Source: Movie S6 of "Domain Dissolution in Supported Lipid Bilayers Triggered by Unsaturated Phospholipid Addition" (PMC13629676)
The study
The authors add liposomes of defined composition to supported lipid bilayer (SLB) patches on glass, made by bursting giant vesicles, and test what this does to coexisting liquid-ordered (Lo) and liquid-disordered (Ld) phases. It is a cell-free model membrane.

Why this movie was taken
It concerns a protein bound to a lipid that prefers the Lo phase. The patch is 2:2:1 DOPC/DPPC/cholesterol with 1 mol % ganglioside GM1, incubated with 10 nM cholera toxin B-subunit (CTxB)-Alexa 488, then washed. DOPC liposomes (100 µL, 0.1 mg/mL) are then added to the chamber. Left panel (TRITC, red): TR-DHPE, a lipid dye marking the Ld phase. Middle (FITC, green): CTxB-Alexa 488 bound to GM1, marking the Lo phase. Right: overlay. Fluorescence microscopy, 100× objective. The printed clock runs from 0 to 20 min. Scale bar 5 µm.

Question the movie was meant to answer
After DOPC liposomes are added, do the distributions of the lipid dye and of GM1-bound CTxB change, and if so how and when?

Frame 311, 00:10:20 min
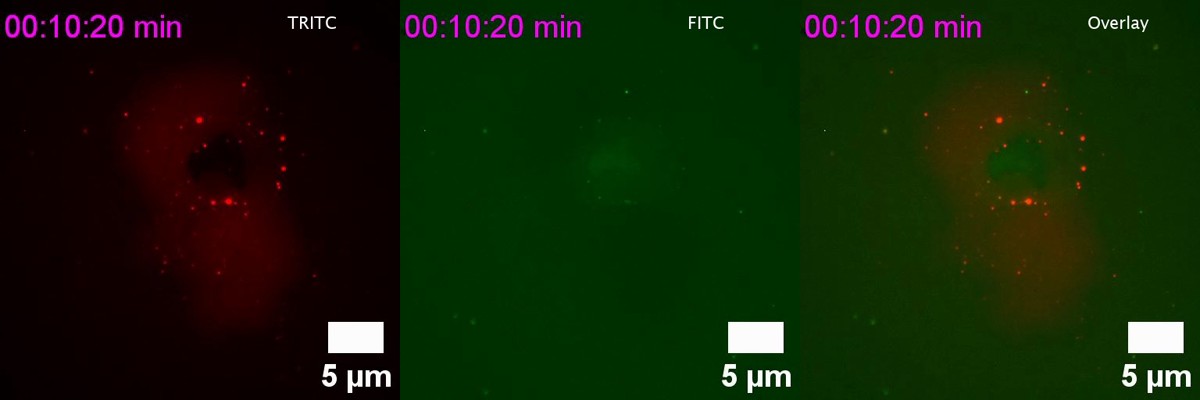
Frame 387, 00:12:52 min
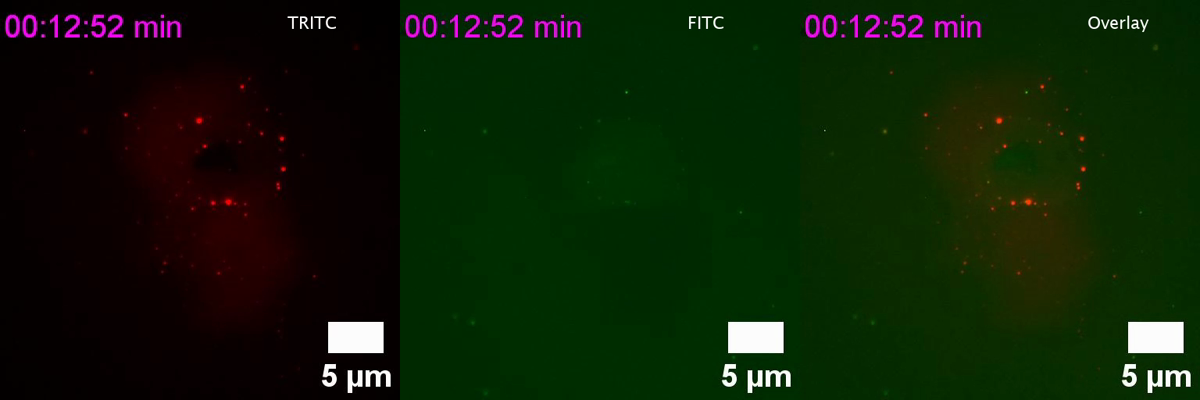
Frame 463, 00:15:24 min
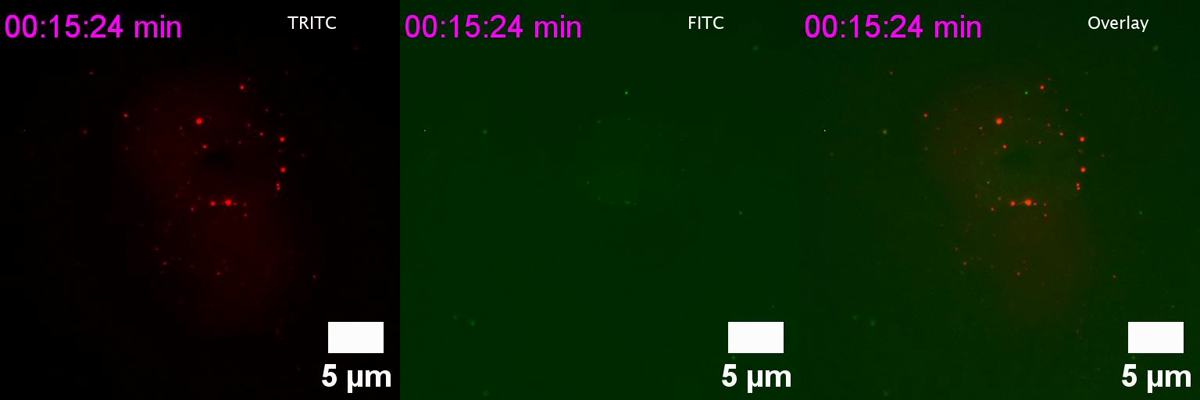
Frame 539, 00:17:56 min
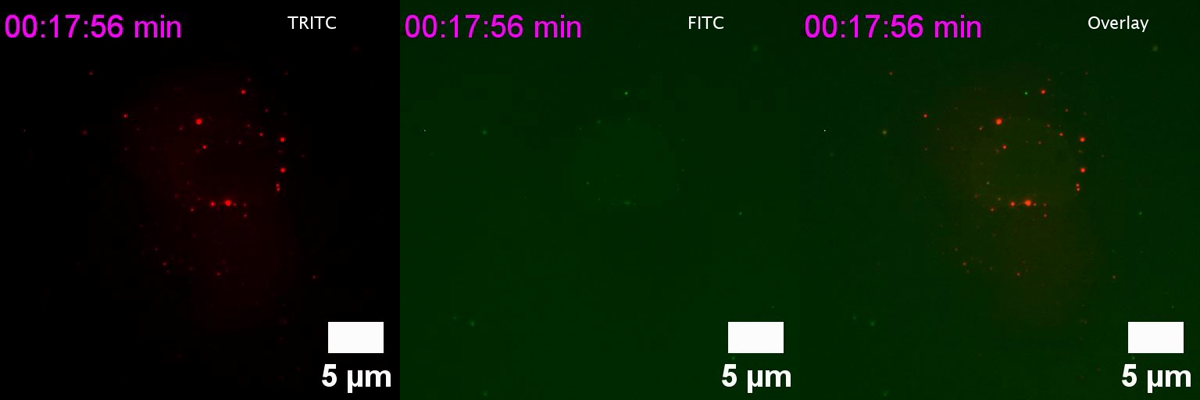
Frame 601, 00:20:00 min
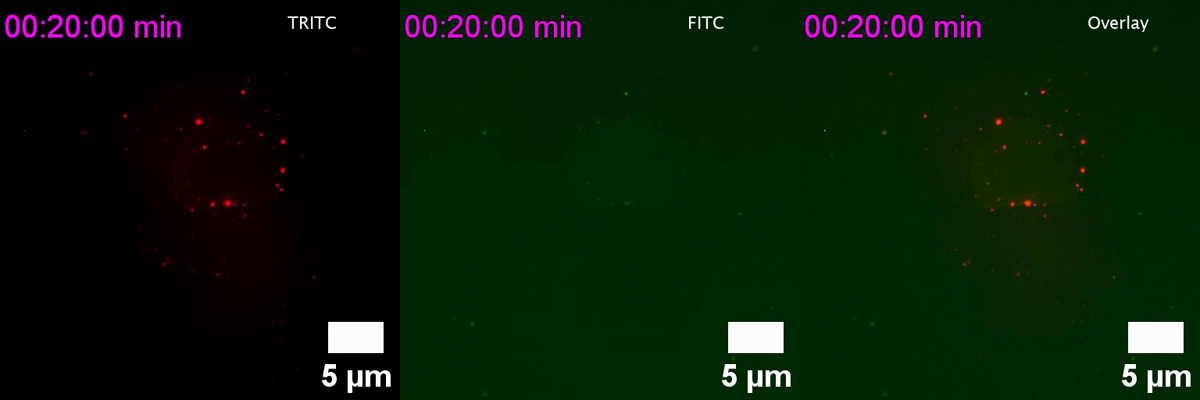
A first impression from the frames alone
CTxB imprint of the vanished Lo domain outlasts visible phase separation. Frames: after dye exclusion ends (about 17:04) a faint CTxB disc persists to 20:00. It matches the original 9 µm outline and not the shrunken remnant, and has a gap where an Ld island had opened and dissolved minutes before. Inference: some CTxB stayed where it sat in the Lo domain while that domain dissolved beneath it, perhaps as a cross-linked GM1 lattice or material held by the glass. If general, CTxB could report where a raft-like domain used to be, which matters for its use as a raft marker. The signal is only a little above its surroundings.

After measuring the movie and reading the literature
Toxin leaves a fixed outline of vanished domain
In one movie of an artificial membrane, a faint toxin stain kept the sharp starting outline of an ordered domain after that domain had dissolved, which suggests that a small part of the toxin was stuck in place rather than slowly drifting away.

Untested first: no FRAP on the toxin, no monovalent toxin, no GM1 dye without toxin and no low-light control exist, and Fig. 11 could not be opened. All that follows is one domain in 1 of 1 toxin movies.

When DOPC liposomes are added, the ordered domain shrinks and has lost visible dye exclusion by about 17 min. The first reader saw a faint toxin disc left behind. It is there. In frames 575-601 it overlaps the starting domain at IoU 0.91-0.93, against 0.23 for the 10-minute remnant and at most 0.78 for rotated outlines. In 7 of 7 late windows, in green and overlay, the starting outline fits better than the remnant or any rotation, the latter by a modest margin. It moves with sample drift, so a compression ghost is unlikely.

Two details need correcting. The gap is not an island that opened late: it is the round disordered island of frame 1, which merged with its surroundings around 4-6 min and is still dark in 7 of 7 late windows, beyond all 189 control spots. And the disc is uniform, with nothing extra where the ordered phase lasted longest (40.0 against 39.9). The pattern therefore seems set at or before the start.

The paper already reports that the original domain stays visible beyond 20 min and attributes it to GM1 cross-linking and slow diffusion, quoting D down to 0.022 µm²/s. The geometry adds something: that D would blur the edge by about 7 µm, whereas the late image fits a blur of 0.2-0.3 µm. I infer that the remaining toxin is essentially immobile.

What holds it is open. Toxin clustering of GM1 is known. But the lipid dye is also darker in the hole, above the 95th percentile of control spots in 6 of 7 windows and above their maximum in 4, and red is higher inside the disc in 8 of 8 sectors, although red does not follow the outline as a whole. The membrane itself may be pinned. Hole contrast also grows between 15 and 20 min, which a passive frozen pattern does not predict. None of 3 TF-Chol DOPC movies leaves a positive imprint, but they are shorter and lack GM1.

The signal is about 3 compressed grey levels and the start is saturated, so the immobile fraction is unmeasured. Overall: a real observation, largely in the source paper, with a modest new argument that free slow diffusion is not enough.

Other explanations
1. Membrane itself pinned or different there, not the toxin specifically (about 25%). For: late red shows the hole (7.6 against 18.0 at 1185 s), red is higher inside than outside the disc in 8 of 8 sectors (2.7-10.1, bright spots at the bottom contribute), and the old Ld footprint persists in red. Bleed from green is unlikely: saturated green at 90-120 s came with red of 11-15. Against: red does not follow the t=0 outline as a whole (correlation 0.03-0.18, below rotated masks in 7 of 7 windows); TF-Chol movies show no outline.

2. Light-driven cross-linking (about 10%). For: repeated illumination, two dyes affected. Against: the long-lived remnant zone is not brighter at the end.

3. Free slow diffusion of cross-linked CTxB, the paper's account, as sole cause (under 5%). Against: edge and hole.

4. Residual Lo domain (about 5%). For: dissolution is judged only by dye exclusion. Against: TR-DHPE is not excluded from the disc (18 against 15).

5. Compression ghost, drift or focus (under 5%). For: blocky video and rising hole contrast. Against: moves with the sample, present in the separately rendered overlay.

6. CTxB adsorbed to glass through Lo-specific defects: not excluded. The paper says CTxB does not bind without GM1.

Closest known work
Nearest: PMC13629676 (source, opened). Same persistence beyond 20 min and a cross-linking explanation. Left as new: the outline is the starting one, its hole survives, and its sharpness argues against free slow diffusion.
PMC8402489 (review, opened, passages): multivalent CTxB clusters GM1, drives phase separation and stabilises ordered domains; a monovalent mutant does not; CTxB is not a passive marker. Differs: no imprint after domain dissolution in the passages read.
PMC3325267 (opened, passages): very slow CTxB diffusion in live cells, not explained simply by the extent of clustering. Differs: cells, no domain dissolution.
PMC5422513 (opened, passages): GM1 phase preference and CTxB binding. Differs: no dissolution.
PMC8209009 (not opened; abstract): CTxB enlarges GM1 domains in live cells.
Searches cover titles and abstracts of open papers only, so older work on immobile CTxB in supported bilayers may be missed.

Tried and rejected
Compression ghost: unlikely, since the imprint follows the drift and appears in the overlay. Rotated-mask null: beaten in 7 of 7 windows, by a modest margin. Remnant as source: IoU 0.23. Chance hole: exceeded all 189 control spots in 7 of 7 windows in green and overlay. Red as a full copy of the imprint: not supported (outline correlation below rotated masks in 7 of 7). Green-to-red bleed as cause of the red hole: too small by the early frames. The off-patch zone in the a check time course was empty and is not used. First edge fits failed; some in a check did not converge, so the blur fit in a check is preferred. The TF-Chol mask test is weak: best shifts often hit the search limit, S3 green reached 0.37 mid-movie (its mask is the whole patch) and 0.11 at the end.

